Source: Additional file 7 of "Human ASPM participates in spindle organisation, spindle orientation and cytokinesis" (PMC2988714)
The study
ASPM is the gene most often mutated in autosomal recessive primary microcephaly and encodes a protein associated with mitotic spindle poles. The authors ask what it does in dividing human cells, using antibody staining, siRNA knockdown, patient fibroblasts and expression of protein fragments.

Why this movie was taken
It belongs to a set of live recordings of cultured human U2OS osteosarcoma cells transfected with siRNA against ASPM (ASP1) or a control siRNA against firefly luciferase (GL3), imaged from 72 h after transfection. This cell received ASP1. Imaging is phase contrast only, in a single panel, with no fluorescent marker, so grey levels reflect optical differences within and around the cells. Cells sat in a glass-bottomed dish at 37°C under a ×40 oil objective. The methods give one image per minute over 4 h; the file has 180 frames, so about 3 h if every image was kept. No clock or scale bar is visible in the frames supplied.

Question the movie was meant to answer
How does a cell treated with ASPM siRNA look and behave over the hours of recording?

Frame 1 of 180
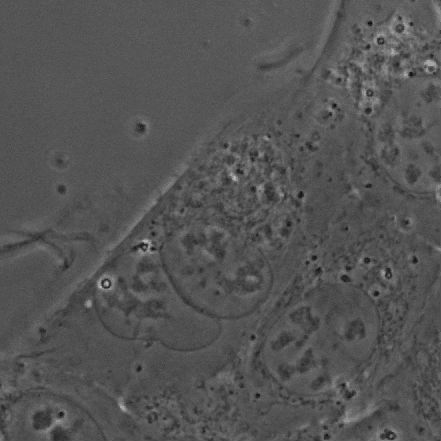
These are flat, adherent U2OS osteosarcoma cells about three days after ASPM siRNA, long enough for most to have divided at least once with reduced protein. In other work, ASPM sits at spindle poles and helps orient the spindle; antibodies have also placed it at the midbody, though tagged ASPM did not go there. Reports disagree on whether losing it makes cytokinesis fail (PMC10047693). Spindle position and cytokinesis are therefore the steps to watch, and the recording asks what such cells look like and do.

All the cells in view are in interphase: they are spread, their nuclear envelopes are intact, and dark, irregular nucleoli persist that would disperse in mitosis. The cell bordering the open glass is the striking one. It appears to hold two large nuclei pressed together, one oval and one indented into lobes, with a single taut edge running past both. That arrangement would fit an earlier failed cytokinesis or faulty segregation, but that division was not filmed, overlapping cells are not excluded, and U2OS cells can show such nuclei without ASPM loss. Vesicles, dense granules and probably mitochondria crowd one side of the oval nucleus, perhaps around the centrosome and Golgi, leaving the peripheral cytoplasm comparatively clear. A ring-like vesicle lies at the free edge beside the lobed nucleus. The neighbour beside it has one rounded nucleus with several nucleoli. One frame cannot show whether any cell is moving or preparing to divide.

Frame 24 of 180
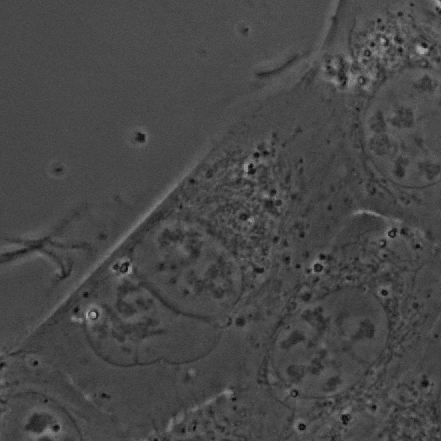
The cells are still in interphase after about 23 min, and what moves is nuclei, organelles and margins. Envelopes and nucleoli persist, and no cell rounds up.

In the cell at the open glass, the oval nucleus slides toward the free edge and over more of its lobed partner's length, while the lobed one shifts away. Their relative motion suggests two separate bodies rather than one deeply lobed nucleus, though a thin bridge is not excluded. They stay pressed together behind one taut edge, which fits, without proving, a shared cytoplasm. In other cells, microtubule motors and actin pull on nuclei through LINC complexes, probably the mechanism here too. The organelle cloud ends up beside the oval nucleus, with threadlike, probably mitochondrial profiles clearer, though focus may contribute.

In the upper neighbour, granules regroup near its margin, leaving clearer cytoplasm beside the nucleus, and a phase-bright ridge, probably an actin-driven ruffle, appears between it and the cell below. This is ordinary interphase motility and says nothing yet about ASPM in division.

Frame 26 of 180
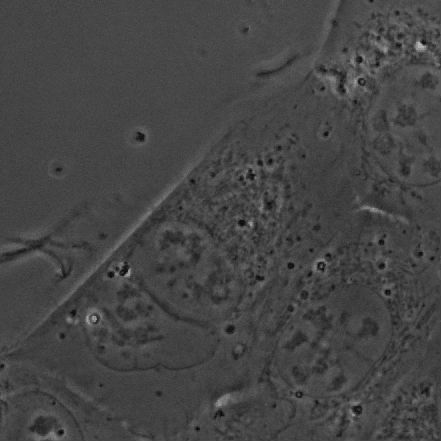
Over these two minutes the organelles and cell margins move while the nuclei barely do, so the nuclear sliding seen earlier was slow drift and vesicle traffic runs on a much faster timescale. In the corner where the upper neighbour meets the cell at the open glass, granules gather into a compact clump, then loosen into a bent row within a minute. They adjoin the neighbour's own granule cloud, but thin margins overlap there, so which cell owns them is unclear. A single dense granule also turns up in the previously clear cytoplasm between that corner and the cell below. Such abrupt steps would suit lysosomes or other endosomes pulled by dynein and kinesin in short runs, though one-minute sampling cannot trace each granule, and the lone one could be debris on the surface.

The two phase-bright ridges also remodel. The upper one keeps its place with a changed outline, while the lower one shortens and thickens, probably as actin-rich membrane folds up and is drawn back.

The paired nuclei stay pressed together with nucleoli intact, so no cell is entering mitosis.

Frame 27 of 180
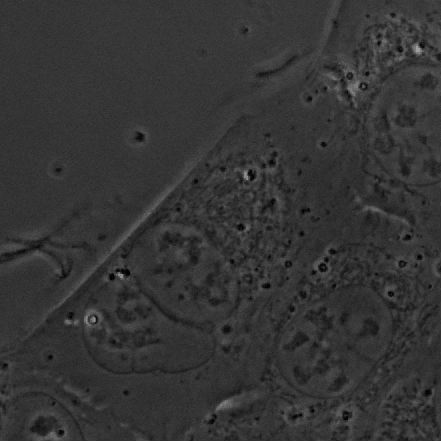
Vesicle traffic in the corner between the upper neighbour and the cell at the open glass goes on rearranging within a minute. The bent row of granules tilts and opens, and one granule now stands apart from it in the clearer cytoplasm. Such steps would suit lysosomes or endosomes carried outward along microtubules, probably by kinesin, though individual granules cannot be matched between frames. The lone granule persists and has shifted slightly, while specks on the bare glass stay put. That favours cargo inside the cell, or something riding on its surface, over debris stuck to the glass.

The lower ridge lengthens again, so its earlier shortening was not a lasting retraction but part of the back-and-forth of an actin ruffle. The ridge between the neighbours thins.

The lobed nucleus keeps the short crease that has run in from its outer border for several minutes, a stable fold or cleft of its envelope rather than a new deformation. The whole picture darkens in this frame, so small changes in contrast carry no biology. The pair stays pressed together and nucleoli persist: still interphase.

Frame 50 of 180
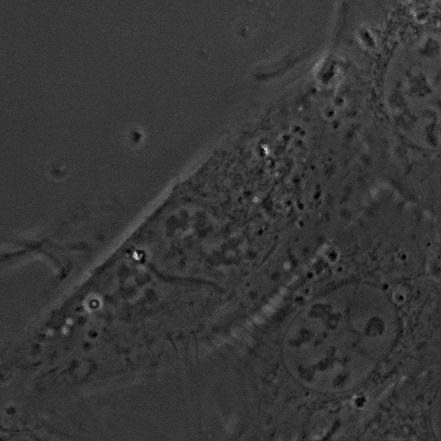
The cell with paired nuclei abruptly pulls in its inner side. For about 19 minutes both nuclei merely drift; then, within the last four, the margin withdraws almost to the lobed nucleus, leaving fine perpendicular strands that are probably retraction fibres still anchored to the glass. A corrugated ridge marks its flank, while the organelle cloud stretches toward the upper end along the free edge. Actomyosin pulling as adhesions release would explain this speed. Both nuclei are carried inside one contracting outline, which strengthens the case for a single binucleate cell.

Both nuclear outlines fade, while the round-nucleus neighbour's stays crisp, so a general focus shift is unlikely. Thickened cytoplasm probably hides them; early prophase is possible, but nucleoli persist and nothing shows envelope breakdown. Ordinary migratory retraction therefore remains as plausible as the onset of mitotic rounding.

The upper neighbour's nucleus and granule cloud move away, and the dense clump in the corner stays behind, so it may belong to the contracting cell. The lower ridge I called a ruffle spread along the lower border before the retraction, so it may have been an unstable cell margin.

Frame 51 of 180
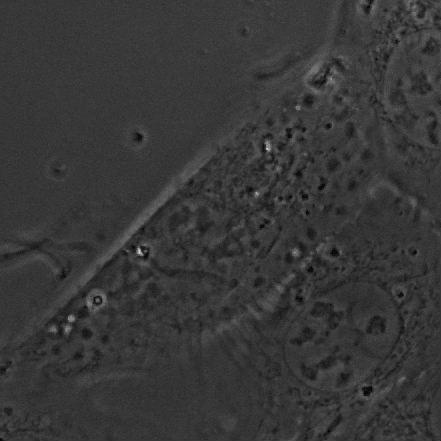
The cell with paired nuclei keeps contracting through this minute and seems to be getting thicker. Its corrugated inner flank narrows and breaks into shorter folds, while the strands below it lengthen. That is what retraction fibres should do when the cell body withdraws from adhesions that still hold the glass. A broader, smoother phase halo lines the free edge, fitting a taller margin under cortical tension. A boundary toward the upper neighbour also becomes clearer, perhaps as this cell draws in there too.

Rounded, phase-dark bodies larger than the granules now show clearly in the formerly clear cytoplasm at the upper end. They are probably swollen vesicles or thicker patches of contracting cytoplasm, and without a marker these cannot be told apart.

Nucleoli in the lobed nucleus blur further and those in the oval one lose contrast, whereas the round-nucleus neighbour stays sharp. Nucleoli disperse in prophase, but thicker overlying cytoplasm could hide them equally well. The dark crease between the nuclear regions persists, so there is no evidence of envelope breakdown, and no condensed chromosomes are resolved. Mitotic rounding thus remains a guess, and one minute cannot separate it from migratory retraction.

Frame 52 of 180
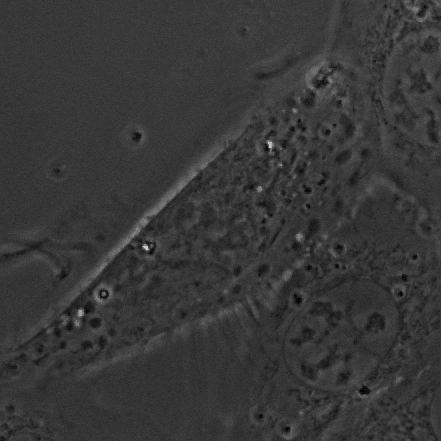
The contraction now draws in the cell with paired nuclei from several sides, so it is no longer a one-sided migratory retraction but a rounding of the whole cell. In this minute its corrugated inner flank is pulled into a nearly continuous edge, and the lower stretch sweeps inward, leaving a fan of probable retraction fibres on the glass. Granules in the lower tail shift along the cell's axis toward its middle, the dense clump at the upper end stays put, and no margin advances in exchange. RhoA-driven cortical actomyosin, acting as adhesions let go, probably supplies the force. In other cells, partial loss of adhesion makes interphase cells round up and leave retraction fibres much as mitotic cells do (PMC10165398), so the shape change alone does not mean mitosis. There are no blebs to suggest apoptosis at this stage.

Nucleoli in both nuclei fade to vague patches and the crease between them is now barely visible, while the round-nucleus neighbour stays crisp. Rounded dark bodies collect in the tail as well as at the upper end. Nucleolar dispersal in late prophase would look like this, but so would a thickening cell lifting the nuclei out of focus. No condensed chromosomes are resolved, so envelope breakdown cannot be judged, and an ASPM effect is not yet testable.

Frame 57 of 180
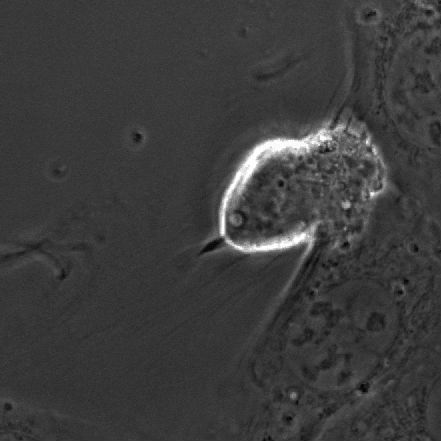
The cell with paired nuclei now pulls itself into a compact, tall body within five minutes, so rounding is clearly under way. Its upper end draws in first, carrying the dense corner clump with it, so those granules belonged to this cell or were attached to it. The long lower tail then collapses abruptly about midway through the interval. The last two minutes shorten the cell further and blunt its free end, leaving a dark tapered remnant and faint strands, probably retraction fibres, on the glass. The intense halo fits a steep, tensed margin, as when cortical actomyosin contracts while adhesions disassemble. The side against its neighbours stays folded, granular and tethered, so release is uneven.

The organelle cloud is packed toward that side, while the region that held the two nuclei is drawn into the haloed part. The ring-like vesicle that lay beside the lobed nucleus can be followed to the blunt free tip. Neither nuclear outline can be traced any longer, and the mottled patches could be nucleolar remnants, chromatin or crowded cytoplasm. Mitotic entry is possible, but so is contraction of a detaching interphase cell or an early step toward apoptosis, and nothing here separates them. The neighbours stay spread with nucleoli intact, so this is a single-cell event, not dish-wide detachment.

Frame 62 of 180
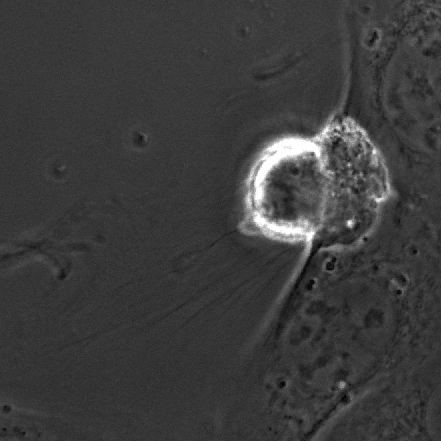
The cell with paired nuclei completes most of its rounding in the first three minutes, then nearly holds its shape, as expected when cortical tension balances internal pressure. Its free end draws in and its dark tapered remnant thins to a retraction fibre, with a small membrane bulge persisting at the base. Fine fibres still mark its former footprint, and its ragged lower flank smooths into a rounded lobe.

The cell ends as two unequal parts rather than one smooth sphere. The haloed dome is the region that held both nuclei, and the granular part is the former organelle cloud; both can be followed continuously through the collapse, so they are one cell. The seam between them is probably a step in height, where the organelle-rich part is still held down among or over the neighbours' thin edges. Nothing indicates a cleavage furrow.

Mottling in the dome gathers into darker, streaky clumps, but no plate or spindle is resolved. In this study's recording of a dividing control cell, rounding instead gives a single sphere ringed by an even halo, in which a chromosome plate shows in the same contrast. The clumps could be condensed chromatin, nuclear remnants or crowded cytoplasm. The neighbours' nucleoli persist but soften, so focus has probably shifted too. Mitotic entry is possible but not favoured, and spindle organisation cannot be judged.

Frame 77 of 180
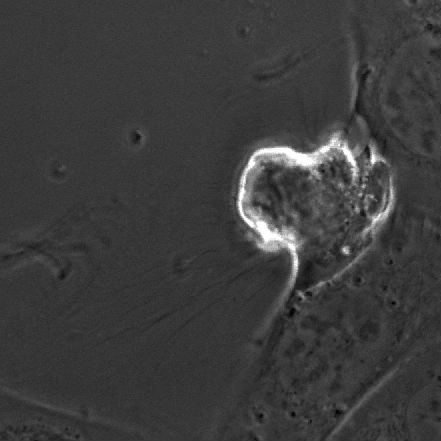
The rounded cell begins to relax and spread on one side without having visibly divided. For about seven minutes the mottled part stays domed, with a bright curved rim closing around it. After that its halo thins and its outline becomes angular, as expected if cortical tension falls and the cell flattens. The smooth, granule-poor lower margin steadily advances over or under the lower neighbour, probably by actin-driven protrusion, while folds open at the upper end.

The seam bends around the dome and then largely dissolves, so it was a step in cell height that disappears as the dome sinks and its contents rejoin the granular part.

Dark, streaky clumps persist and shift, without a resolvable plate or separating masses. Shallow notches lie between the two parts, but they do not ingress like a cleavage furrow. The relaxation starts within about a quarter of an hour of rounding. In this study's dividing control cell, a smooth sphere instead lasts about 20 minutes, with a chromosome plate, before anaphase splits it. Rounding outside mitosis therefore fits better than a completed division cycle. An abnormal mitosis with very early exit is not excluded, and ASPM loss cannot be blamed from one cell.

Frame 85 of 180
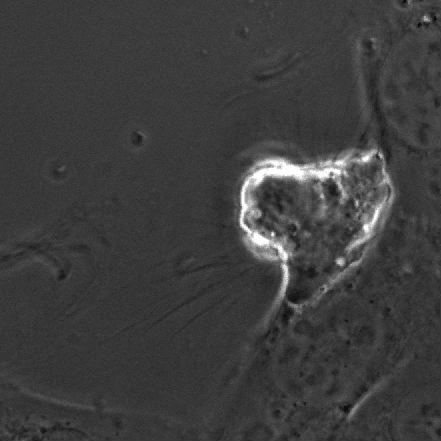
The rounded cell goes on relaxing into an angular, partly spread shape without dividing. For about five minutes it mostly holds its outline. Then, within roughly two minutes, its upper side straightens, and the curved ridge and folds there open into a granular corner against the upper neighbour. This probably reflects cortical tension falling while protrusion and adhesion pull membrane outward. The upper notch flattens instead of ingressing, which weakens any reading of it as a cleavage furrow. The dome shrinks slightly as the lower tip creeps over or under its neighbour.

Inside, the dark streaks become more scattered patches, with no plate or separating masses resolved. They could be chromatin, or just organelles and other cytoplasm. A pale round body comes back into view at the free edge. It is probably the ring-like vesicle that lay there before rounding, hidden until now by the halo and seen out of focus, as it was when the tip blunted; it is not a new bleb. It marks this side as the same stretch of cortex, so the cell has relaxed without turning itself around. Ending without division now looks likely, but whether mitosis was ever entered stays open, and no nucleus can be seen.

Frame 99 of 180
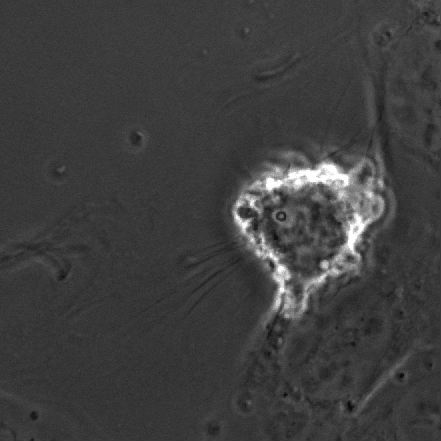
The cell switches from relaxing to vigorous surface blebbing, as expected when actomyosin contraction drives cytoplasm through weak spots in the cortex. For about four minutes it smooths into a triangle, absorbing the dome. A small rounded bleb then shows at the lower tip and the free edge turns scalloped, while the ring-like vesicle kept since the start comes back into focus there and persists. From about the eighth minute distinct blebs stand out toward the lower neighbour, at the free edge and at the upper corner, and within about five minutes they cover nearly the whole margin. The central body becomes rounder and the upper corner pulls in, exposing fine strands that are probably retraction fibres.

Blebs over most of the margin, with no furrow or separating masses, make apoptosis the leading reading; in other cells, caspase-cleaved ROCK1 drives such contraction and blebbing (PMC8087448). Blebbing also accompanies anaphase and mitotic exit, so death is unproven without fragmentation or lasting collapse. The relaxation just before was therefore short-lived, not a recovery. The mottled interior still shows no resolvable chromosomes or nucleus, while the neighbours remain spread, so this is not dish-wide damage. Neither a preceding mitosis nor an ASPM cause is established.

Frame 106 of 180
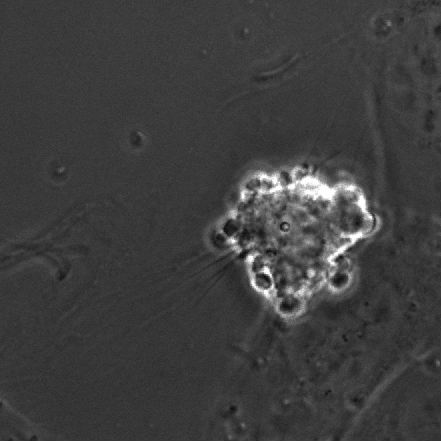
The cell's blebbing matures from small surface blisters into fewer, larger, dark-filled blebs, strengthening apoptosis as the leading reading. Over the first two minutes, blebs at the free edge and lower tip enlarge. Several then become distinct spheres, and the lower tail shortens into one of them. Pressurised cytoplasm probably flows into each bleb where membrane separates from the cortex. Near the lower neighbour, one bleb extends on a narrow neck, then draws back within a minute, suggesting that actin and myosin reassemble beneath its membrane. Such cycling needs ATP, so passive necrotic swelling is less likely.

The blebs surround the whole body without elongation or a furrow, unlike the polar blebbing typical of anaphase. The cell stays in one piece, and retraction fibres still tether it to the glass. The ring-like vesicle persists, but no nucleus or condensed chromatin can be resolved, so neither death nor prior mitosis is proven. The neighbours remain spread, although the upper one's margin loosens where it met this cell.

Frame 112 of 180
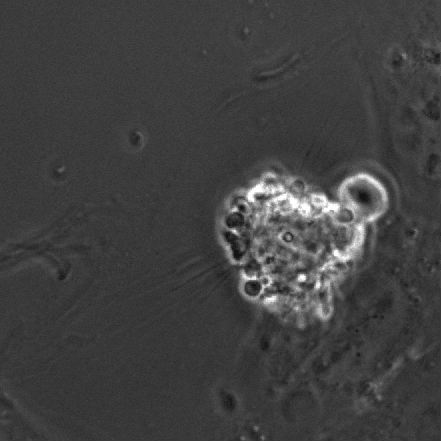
The blebbing cell now grows one outsized bleb that does not draw back, as if its cortex fails locally to rebuild. Small blebs keep cycling for two minutes. Then, within the third, a smooth sphere balloons from the corner facing the upper neighbour. It enlarges a little more and holds for the last few minutes, while a finger-like bleb near the lower neighbour lengthens and shrinks back within about two. Pressure probably drives cytosol through a wider cortical tear or detachment there; its granule-free look fits fluid outrunning organelles, though the halo hides detail. Continued cycling elsewhere argues that ATP and actomyosin are not exhausted.

The body also loses its triangular corners and becomes more compact. The strands at its upper side fade, perhaps as retraction fibres release, though focus may contribute.

This modestly strengthens apoptosis, but the sphere stays attached, nothing fragments, and no condensed nucleus or chromosomes are resolved. The neighbours remain spread. Whether a failed mitosis came first, or ASPM loss matters, is still undecided.

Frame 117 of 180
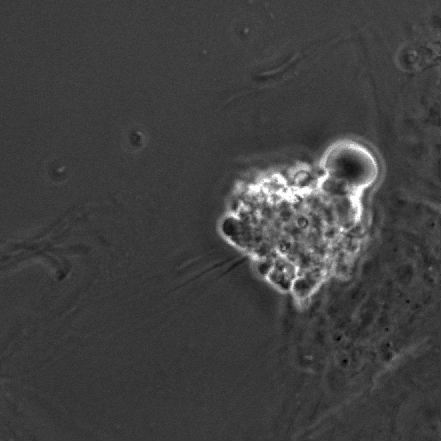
The cell keeps its outsized bleb and slowly inflates it, while smaller blebs still cycle around the rest of the margin. The large sphere widens modestly over five minutes and leans outward along the upper neighbour's side. A smooth, granule-poor zone also opens at its base, as if cytosol is collecting behind a cortex that never rebuilds there. By contrast, a club-shaped bleb on the upper side emerges within a minute, holds for about two and then shrinks, so actomyosin probably still works locally.

One free-edge bleb rounds up and persists, and the lower-tip bleb draws down to a point. By the end, the free flank carries fewer separate blebs and looks more angular, perhaps because tethering fibres, now darker, still hold it.

The lower neighbour's granules and near margin shift away from the open glass, suggesting ordinary motility in a still-spread cell. The blebbing cell does not fragment or lyse, and no nucleus or chromosomes can be resolved. Prolonged apoptotic-type blebbing remains the leading reading, still without proof of death or any preceding mitosis.

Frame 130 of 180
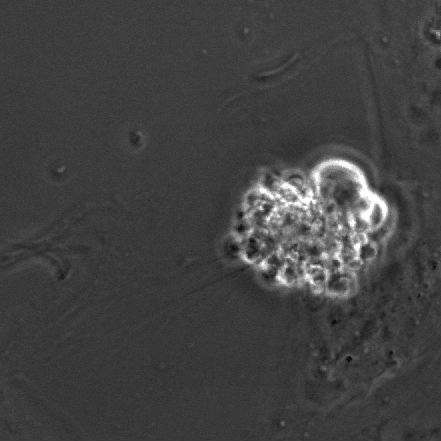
The blebbing cell now joins its outsized bleb to the cell body, so the bleb looks like a broad lobe rather than a sphere on a neck. Within about two minutes the bleb's base widens into the clear zone beneath it. Mottled, membrane-like profiles then appear inside, probably cytoplasm and organelles entering the clear cytosol, though overlapping blebs could look similar. A secondary bleb buds from its outer flank, and by the end the lobe sits lower, so the cortex there may be partly rebuilding, contrary to my suggestion that it never does.

The lower tip draws in early, the free-edge fibres fade and the triangle becomes a rounded cluster, consistent with releasing adhesions. Small blebs and a thin upper finger come and go, so contractility and probably ATP persist. The ring-like body can no longer be followed by the end.

Prolonged apoptotic-type blebbing remains the leading reading, but no detached fragments, furrow or condensed nucleus is resolved. The upper neighbour's organelles move away while the lower neighbour stays spread.

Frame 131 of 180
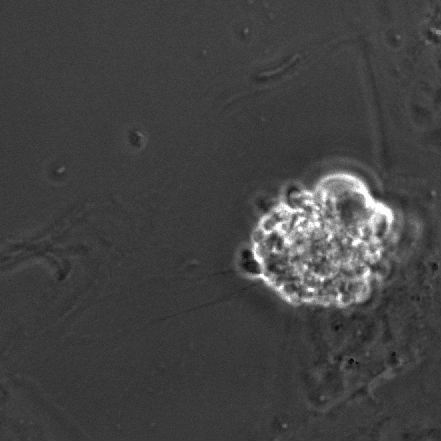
The cell lurches bodily toward the lower neighbour in one minute, by roughly an eighth of its width, while the specks on the glass stay put. Fibres toward the open glass show again, and one now meets the cell lower down. My earlier suggestion that adhesions there had released was therefore premature; uneven actomyosin pull, with some tethers giving way and others holding, probably shifts the cell.

At the same moment the separate spheres along the lower and free sides give way to a smoother, nearly continuous rim. Actin and myosin reassembling beneath bleb membrane could draw them in. But the area the cell covers hardly changes, so part of the smoothing may come from the cell tilting or from a slight change of focus. One dark bleb stays at the free edge, and two more stand out on the upper side, so blebbing has not stopped.

The large lobe sinks further into the body and keeps its dark contents, which supports a partly rebuilt cortex rather than a simple fluid blister. Nothing detaches, and no nucleus or chromosomes are resolved, so apoptosis remains likely but unproven.

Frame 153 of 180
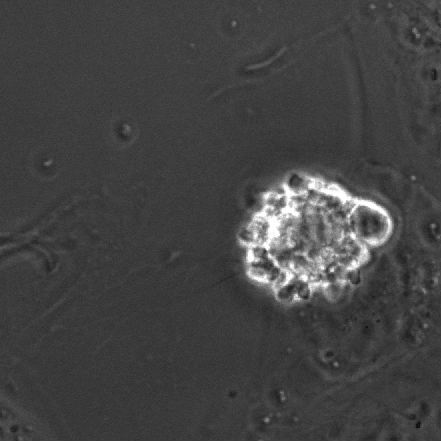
The blebbing cell rebuilds its cortex in one place while it fails in another, so the site of its largest bleb moves around the cell. Over about ten minutes the upper lobe sinks into the body, probably as actomyosin reassembles under its membrane, which confirms that this region recovers. Before it has gone, hazy bulges spread over the neighbouring cells' side, and a dark-centred sphere stands out there, set off from the body. Within about four minutes its base broadens against the body. It then stays, rounding up behind a sharp boundary but not detaching.

Smaller blebs keep cycling, including one that lengthens near the lower neighbour and is largely gone four minutes later. After about an hour of blebbing, contractility and probably ATP persist.

In the later half a rounder central zone emerges, ringed by blebs. It might be a contracted core or a nuclear region, though focus may contribute, and no condensed chromatin is resolved. Apoptosis remains likely but unproven, without fragmentation or lysis, and the lower neighbour stays spread.

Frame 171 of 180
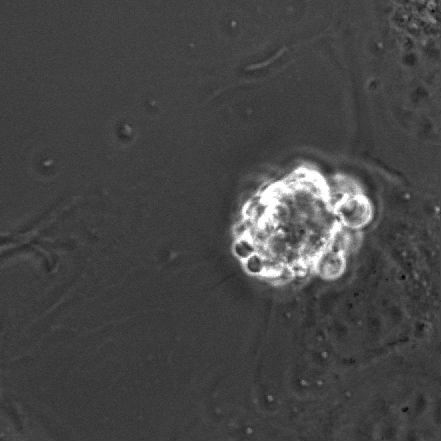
The cell takes back its large neighbour-side bleb, then its blebs reorganise into fewer, more distinct spheres around a shrinking, compact core. The big bleb shrinks gradually and by about twelve minutes has largely merged into the margin, so its sharp boundary did not mark a fragment about to separate; actomyosin probably reassembled beneath its membrane. Within the last six minutes a sphere stands out again at that site, ending on a narrow neck, and another rounds up beside the lower neighbour. Hazy bulges behind them probably lie at other heights. Two dark spheres persist at the free edge, while the many small blebs between become less distinct.

The cell's outline covers about 5% less area than at the start of the interval and its halo grows brighter, so it is becoming rounder and perhaps smaller. The rounder central zone has a thick rim on its upper side, which supports a contracted cell core, but no condensed chromatin is resolved. Shrinkage and necked spheres would suit apoptosis, yet no body detaches. Apoptosis remains likely but unproven, and the neighbours stay spread while their granules move.

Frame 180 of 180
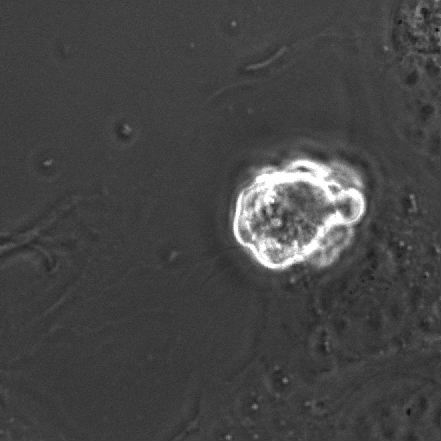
The cell smooths its free side while blebbing persists toward its neighbours, so cortical failure is again confined to one side. At the free edge, the dark spheres hold for about three minutes, then flatten and lose their separate outlines over the next three. The margin there barely moves inward, so adjoining blebs probably merge as the cortex rebuilds beneath them, rather than simply being pulled back. The sphere toward the neighbours first looks sharply set off, then its neck widens and grey, cytoplasm-like material runs from the core into it, so it is still open to the cell and not a separating apoptotic body. The bleb beside the lower neighbour spreads into a hazy lobe.

The recording ends after almost 90 minutes of blebbing, with the cell undivided, in one piece and still remodelling, but its outline now covers about a fifth less area than 50 minutes earlier. Such slow compaction fits apoptotic shrinkage, though rounding up could contribute. Apoptosis remains the leading reading, but its completion is not seen. No chromosomes or spindle were ever resolved, so neither prior mitosis nor an ASPM cause is established by this single cell. The neighbours stay spread and motile.

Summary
A spread U2OS cell balances actomyosin tension against adhesion and internal pressure, and this cell shifts that balance repeatedly. For about 45 min it stays in interphase, with two large nuclei pressed together, nucleoli intact and organelles moving. From about 46 min its inner margin withdraws, leaving probable retraction fibres, and both nuclei fade from view inside one contracting outline. By about 61 min it is compact and haloed, as expected for cortical tension working while adhesions release. It never becomes one smooth sphere: a dome forms where the nuclei were, beside a granular part that was the organelle cloud. Mitotic entry is possible, but no chromosomes or spindle are resolved.

From about 69 min it relaxes, becoming angular and partly spread by 84 min without dividing. The first bleb shows near 88 min, and by 98 min blebs cover most of the margin, probably as contraction drives cytoplasm through weak cortex. One outsized bleb balloons at about 108 min and is later reabsorbed, while others cycle. Over the last 50 min the cell's outline shrinks by about a fifth. At 179 min it is undivided, in one piece and still blebbing. Its neighbours stay spread.

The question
The movie answers this partly. It shows clearly how this ASP1-treated cell behaves: it starts with apparently paired nuclei (frame 1), retracts and rounds (frames 46–62), relaxes without a furrow (frames 69–85), then blebs for almost 90 min (about frame 89 to frame 180) while slowly compacting. Apoptosis is the leading reading, but fragmentation, lysis and condensed chromatin are not seen.

It does not show whether the cell entered mitosis, how any spindle was organised, or whether ASPM loss caused this outcome. The study's control recording shows that a plate, anaphase and cleavage can be seen in this contrast; none appears here. One unlabelled cell, without its knockdown measured, cannot decide the cause. Comparison with many GL3 cells is needed.

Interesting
First, two nuclei travel inside one contracting outline (frames 1–51). This could record an earlier failed cytokinesis, which some but not all studies report after ASPM loss (PMC10047693). I am fairly confident the cell is binucleate, but not of the cause. Filming from transfection with histone and membrane markers, and counting binucleate cells in ASP1, GL3 and siRNA-resistant rescue cultures, would test it.

Second, the cell rounds and partly respreads before blebbing (frames 50–99). Rounding outside mitosis fits best: the relaxation begins within about a quarter of an hour, sooner than the control cell leaves its sphere, and interphase cells losing adhesion round in much the same way (PMC10165398). Aborted mitosis is not excluded. The sequence is clear; its meaning is uncertain. Histone, tubulin and cyclin B1 reporters with a caspase sensor would separate these.

Third, the largest bleb changes site, and even a huge one is reabsorbed (frames 109–171). Local cortical repair during possible apoptosis would explain this. I am confident of the cycling, less so of the mechanism. Imaging actin, myosin and membrane, with ROCK or caspase inhibition, would test it.

